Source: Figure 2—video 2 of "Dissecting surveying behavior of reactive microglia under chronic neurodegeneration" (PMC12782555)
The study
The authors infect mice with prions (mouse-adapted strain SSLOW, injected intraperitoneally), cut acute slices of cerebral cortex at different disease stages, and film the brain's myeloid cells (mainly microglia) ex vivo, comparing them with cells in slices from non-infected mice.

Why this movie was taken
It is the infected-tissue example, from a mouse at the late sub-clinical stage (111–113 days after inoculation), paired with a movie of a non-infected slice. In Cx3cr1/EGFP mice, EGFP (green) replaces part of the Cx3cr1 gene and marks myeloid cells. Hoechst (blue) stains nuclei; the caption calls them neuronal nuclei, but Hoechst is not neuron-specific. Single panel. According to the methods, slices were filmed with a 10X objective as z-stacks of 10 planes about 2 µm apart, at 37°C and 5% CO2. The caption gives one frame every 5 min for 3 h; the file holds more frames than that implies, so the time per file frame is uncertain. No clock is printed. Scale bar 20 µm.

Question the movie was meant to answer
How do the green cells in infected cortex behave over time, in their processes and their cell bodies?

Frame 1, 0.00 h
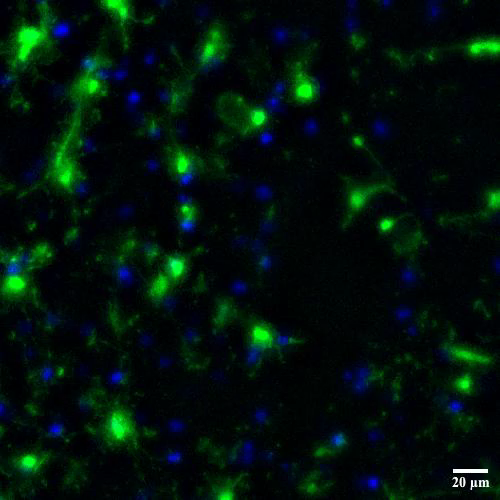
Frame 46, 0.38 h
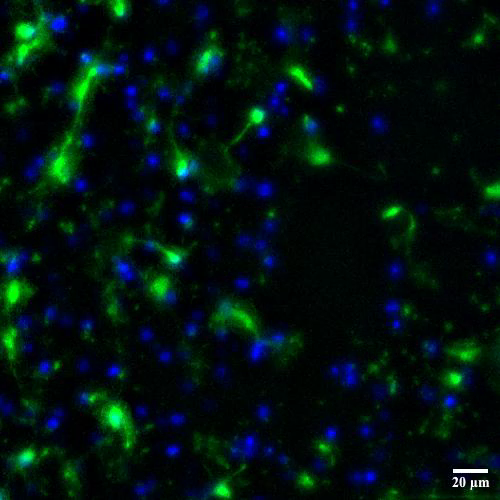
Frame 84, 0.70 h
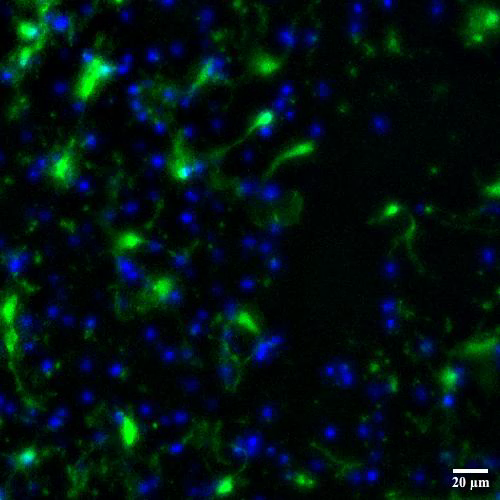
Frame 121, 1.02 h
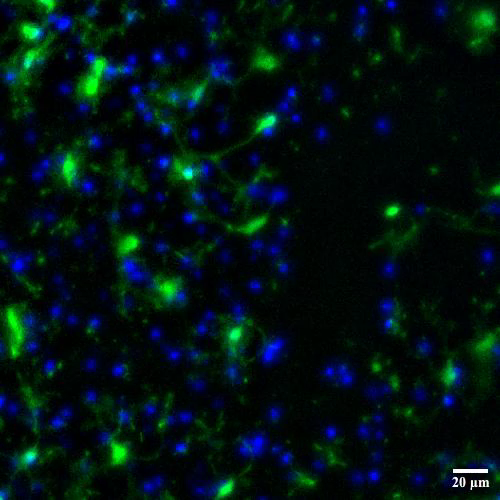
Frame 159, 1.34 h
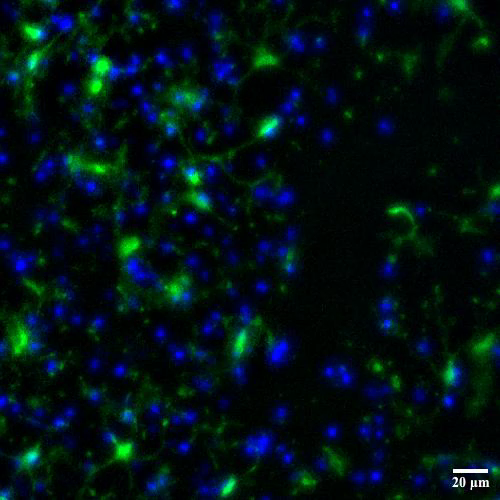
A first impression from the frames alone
One microglial cell makes a net crossing of roughly 100 µm in one sustained direction, then parks and resumes probing. Seen: the notes' several-armed cell, sheet-led cell, cell beside the stalk's end and late round-bodied cell appear to be one cell. It leaves the sparse side, crosses the upper part of the cell-poor zone trailing a long thin tail, and enters the nucleus-rich tissue. It moves on in steps without going back and stops near 2.05 h. It then stays round and nearly still to the end while sending out processes, including a flared one at 3.00 h. By the scale bar, the net path is roughly 110 µm (my estimate by eye). Inference: sustained direction followed by arrest fits guided migration and a switch back to surveying better than random shuffling. A slice-injury cue is an alternative to a disease cue.

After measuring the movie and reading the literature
A microglial cell's long walk, already shown
In one slice of prion-infected mouse brain, one microglia-like cell crawled about 113 µm along a turning, stop-and-go path and then parked, but the authors already show this same cell in another video of the paper, and nothing shows that it was being guided.

Guidance, the reader's main inference, is not established. It needs a target, a cue and many cells, and the one informative test went against it: a walk with this cell's own turning angles gets as far in 12-43% of simulations. What is confirmed is the journey of one cell in one slice.

That cell starts with several arms on the sparse side of a nucleus-poor zone and ends round and parked among nuclei. The file holds 48 real time points, the rest being repeats. Viewed one by one they show a single body. When it abuts a second cell, both bodies remain visible in green. After drift removal it moves 113-114 µm net by the printed bar, then 2 µm for the rest of the film. Of 34 automated tracks, it alone exceeds 100 µm; the next is 31 µm. A looser threshold broke its track into pieces, the longest 65 µm. In the non-infected slice, 0 of 35 tracks reach 15 µm, or 5 of 69 at the loose threshold, none beyond 20 µm.

Two details need changing. The motion is not one sustained direction: the cell pauses, reverses slightly and turns by up to 78-94 degrees at coarse sampling; straightness is 0.64-0.74. And a sister video of the same recording ends at the 36th time point, about 3 h, so this file covers nearly 4 h and the stop comes at about 2.4-2.7 h.

The path does beat an uncorrelated random walk, but only marginally once coarsened, and the cell was chosen because it moved most. Intrinsic motility is plausible, since isolated reactive cells stay mobile in vitro without outside stimulus; yet added neurons make them more directed, so cues may matter. Whether pauses fall beside nuclei was not measured. One non-infected slice cannot exclude a slicing effect.

The finding is in the paper. Figure 4-video 5 crops this recording, boxes this cell and says that it crosses the field and surveys six neurons. Protrusion first, soma second, and pauses at neurons are described in the text. A later paper from the group says that P2Y12 loss leaves prion-induced mobility intact, so a P2Y12 block may not be decisive.

What is left is small. This cell's travel exceeds the sub-clinical values that I could read in four plots, so the fastest cells may be missing from them. Against that, one plot was tracked by hand, the field may not be included, the scale bar is uncertain, and Figure 3-figure supplement 1 was not opened. The authors already say that their speeds are probably underestimates.

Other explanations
Likelihoods are judgements and the first three can overlap.
(1) Guided migration to a target, then return to surveying (reader's view), ~20%. For: straighter than an uncorrelated walk (p=0.0001 raw). Against: coarsened p is 0.005-0.049 and the cell was picked from 34-42 tracks, so the weaker values would not survive correction; the persistent null matches it (p=0.12-0.43); no target stain.
(2) Intrinsic persistent motility, ~55%. For: the persistent null; isolated reactive cells stay mobile in vitro without outside stimulus. Against: the null reuses the cell's own turns, so it is weak evidence; N2a neurons made reactive cells more directed in vitro, so cues can matter.
(3) Slice injury or cut-surface cue, ~25% as contributor. For: very thin cut tissue. Against: 1 of 1 non-infected slice shows no such crossing, though one slice cannot exclude it.
(4) Identity swap, drift or splice, <5%: drift is 7 px against about 200 px of travel; every time point inspected.
(5) Infiltrating myeloid cell, not excluded: EGFP marks all Cx3cr1 myeloid cells, as the authors concede.

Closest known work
Nearest: PMC12782555 (source, opened): same cell and same migration with neuron visits (Fig 4-video 5). Left over: the net distance, straightness, late parking, and a negative guidance test for one cell. 
PMC13365027 (opened): same laboratory; a subset of microglia in aged cortex slices migrates far; states that P2Y12-deficient prion microglia stay highly mobile. Different condition. 
PMC3398896 (opened): microglia in NMDA-injured hippocampal cultures migrate from adjacent or remote areas to the damaged layer and surround injured neurons. Defined injury, slower imaging. 
Search-result abstracts only, not opened: PMC10629543 (about 5% of adult cortical microglia mobile in vivo, more after microbleed), PMC13476746 (migration toward laser lesions), PMC12157537 (preprint of the source).

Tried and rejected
Identity swap at 0.70-0.94 h and 1.28-1.54 h: rejected. Drift: rejected. Repeated frames: real, change the clock only. Uncorrelated random walk: rejected for the raw track, borderline when coarsened; persistent walk: not rejected. Pauses nearer nuclei: not tested, code error, no calls left. This cell's track in Fig 2c sub-clinical: none matched by eye, field could differ. Fig 4-video 2 as the same field: inconclusive, best match 0.71 near the edge of the scales tried. MSD exponent 1.63 while moving shows persistence, not guidance.

